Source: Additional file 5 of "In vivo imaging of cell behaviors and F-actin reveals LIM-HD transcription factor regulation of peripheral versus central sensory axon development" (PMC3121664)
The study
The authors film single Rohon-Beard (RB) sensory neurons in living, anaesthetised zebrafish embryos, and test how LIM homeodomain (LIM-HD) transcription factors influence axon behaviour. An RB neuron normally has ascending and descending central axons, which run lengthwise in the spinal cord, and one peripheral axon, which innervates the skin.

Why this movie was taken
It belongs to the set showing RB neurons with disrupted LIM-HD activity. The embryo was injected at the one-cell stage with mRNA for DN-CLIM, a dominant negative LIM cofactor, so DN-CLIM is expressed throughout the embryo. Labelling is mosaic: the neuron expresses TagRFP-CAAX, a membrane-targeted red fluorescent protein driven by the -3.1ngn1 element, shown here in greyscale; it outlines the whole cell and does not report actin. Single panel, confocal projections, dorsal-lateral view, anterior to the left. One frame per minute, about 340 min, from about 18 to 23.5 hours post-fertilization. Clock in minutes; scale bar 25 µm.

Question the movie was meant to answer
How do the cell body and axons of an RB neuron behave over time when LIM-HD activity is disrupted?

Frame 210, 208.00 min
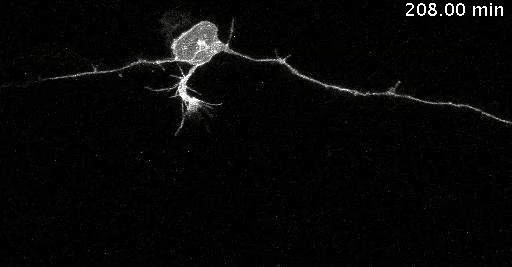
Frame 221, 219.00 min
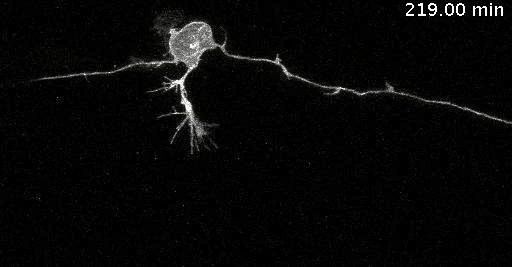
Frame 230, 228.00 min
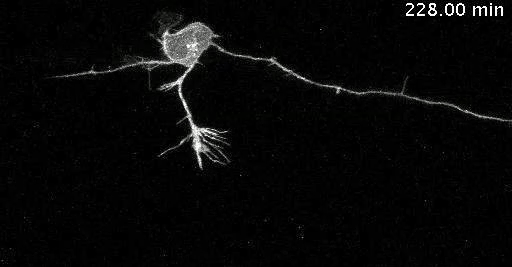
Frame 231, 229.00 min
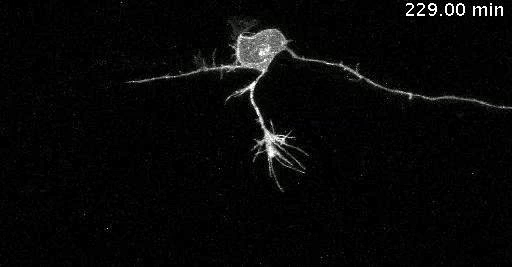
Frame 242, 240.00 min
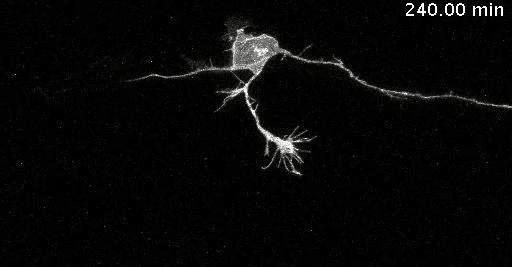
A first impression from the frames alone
A diffuse veil replaces sharp filopodia just as fast elongation begins. Seen: for about 130 min the tip is a bright core with crisp filopodia and little net growth. A dim, hazy sheet then appears around 208 min. The tip stays hazy while the shaft lengthens rapidly, and crisp filopodia return by about 228 min. The previously knobbly shaft smooths at the same time. Inference: the mode switch may mark a change of environment, such as leaving the cord margin or meeting a new substrate, or a switch to lamellipodial protrusion. If so, the long search would be a failure to cross a boundary, not a failure to grow. The haze could also just mean the tip moved in depth, which would itself fit cord exit.

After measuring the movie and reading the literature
Hazy axon tip is probably an out-of-focus effect
In one fish touch neuron the axon tip does look hazy as it starts growing faster, but the haze probably means the tip lay at the edge of the imaged depth, because it sharpened within one minute while a distant part of the same cell dimmed.

The direct test, tip depth in the original stacks, cannot be run: only projections are available. What follows rests on one neuron and one haze episode.

The first reader saw a hazy sheet replace sharp filopodia at the tip of a peripheral axon as it began to grow fast, and suggested a change of protrusion or of environment, or simply a change of depth.

Haze and growth are both in the pixels. A dim, grainy fan lies on one side of the tip from frame 208 to 228. The bright core lengthens from 25 to 45 µm, about 56 µm/h, between a flat and a slow phase. But the flat phase lasts about 40 minutes, not 130. Dim processes appear from about frame 170 and are proportionally commonest at 200-207, before fast growth. Sharp filopodia persist beside the haze. That timing does not suit a switch that launches elongation.

The haze ends in one minute. Between frames 228 and 229 the fan resolves into crisp filopodia and brightens from 33 to 53, while the far ascending axon falls from 18 to 5 and its nearer part stays constant. That axon's step is the largest of 127 boundaries. The field shifts sideways two frames later. A change confined to the growth cone should not dim a distant axon; a shift in imaged depth would do both.

S3, wild type, shows the same pairing. An axon fades, and at frames 202-203 its shaft appears sharp while both far central axons dim. Its legend says the axon grows out of the focal plane. So 2 of 2 sharpening events carry this signature. In S2, two wild-type axons lengthen without a comparable veil in the frames sampled.

Some measurements went the other way. Two pooled tip measures miss the 228/229 step (ranks 126 and 81 of 127); the box that shows it was chosen after viewing. The fan had been brightening gradually beforehand. An apparent opposite depth shift at 153-154 did not blur the tip at once. Pooled sharpness is lowest at growth onset, as a mode switch would also predict.

I put depth blur or truncation at about 85% for this episode. Seen: the step and the distant dimming. Untested: what shifted the depth, and why the tip was there. Cord exit is plausible, since growth cones enlarge and bifurcate on exit, but nothing marks the boundary. Stalling then speeding at a cord boundary is known for DRG axons entering it. What is left is an unexplained pause in one neuron.

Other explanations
1. Lamellipodial switch at growth onset, about 0.08. For: the fan is sheet-like at 210-212 and pooled sharpness is lowest at 208-215. Against: haze precedes growth, filopodia persist, the end is a one-frame step shared with a distant axon, and both S2 axons elongate without a veil. Test needed: actin label or single z-planes; not possible here.
2. Leaving the cord, with depth change as its sign; compatible with the best explanation. About 0.4 that exit falls within frames 170-229. For: the growth cone later bifurcates (about frames 242-253, supplied frames) and the paper says growth cones enlarge and first bifurcate on exit. Against: no cord edge, laminin or skin label, and haze from frame 170 gives no sharp crossing time. Untested.
3. Another labelled cell over the tip, about 0.02. The haze is contiguous with the growth cone and resolves into its filopodia.
4. Display, bleaching or compression change, about 0.02. Background and soma brightness are flat.
5. The flat phase and burst are themselves partly depth artefacts (foreshortening or cut-off); in S3 the tip nearly vanishes and reappears further out. About 0.4 that it contributes; cannot be excluded.

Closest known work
Nearest: PMC3121664 (opened), the source. Same: an axon out of focus in movie 3, growth-cone enlargement and bifurcation at exit, slower mean peripheral growth in DN-CLIM. Differs: nothing on this haze.
PMC6362287 (opened, passages): zebrafish DRG pioneer axons stall up to 100 min at the cord boundary, form actin-rich structures, then speed up and return to filopodia. Same: stall, boundary, changed tip form. Differs: cell type, entry not exit, and actin and glial labels.
PMC2278142 (opened, passages): TAG-1 and laminin-α1 in midbrain nucMLF growth cones; no cord exit.
PMC8248161 (abstract only): midline choice points.
Left as new: only an unreported 40-min flat phase followed by fast extension in one neuron, cause untested.

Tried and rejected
Pooled tip sharpness and pooled 95th percentile failed to find the visible 228/229 change (ranks 126 and 81 of 127), so as haze gauges they are not validated; a fixed box on the hazy side, chosen after seeing the frames, was used instead. The dim/bright ratio also reads low at 216-228 although haze is visible there. First index run failed with a shape error. Spliced or repeated frames: no near-identical pairs; the only large jump is the shift at 230/231. Bleaching or gain: background and soma stable. S3 whole-axon extents were too noisy; fixed far-axon windows used. The neighbour-cell window was not a clean depth gauge, and a patch near the soma did not change at 228/229 (63.6 to 63.8).

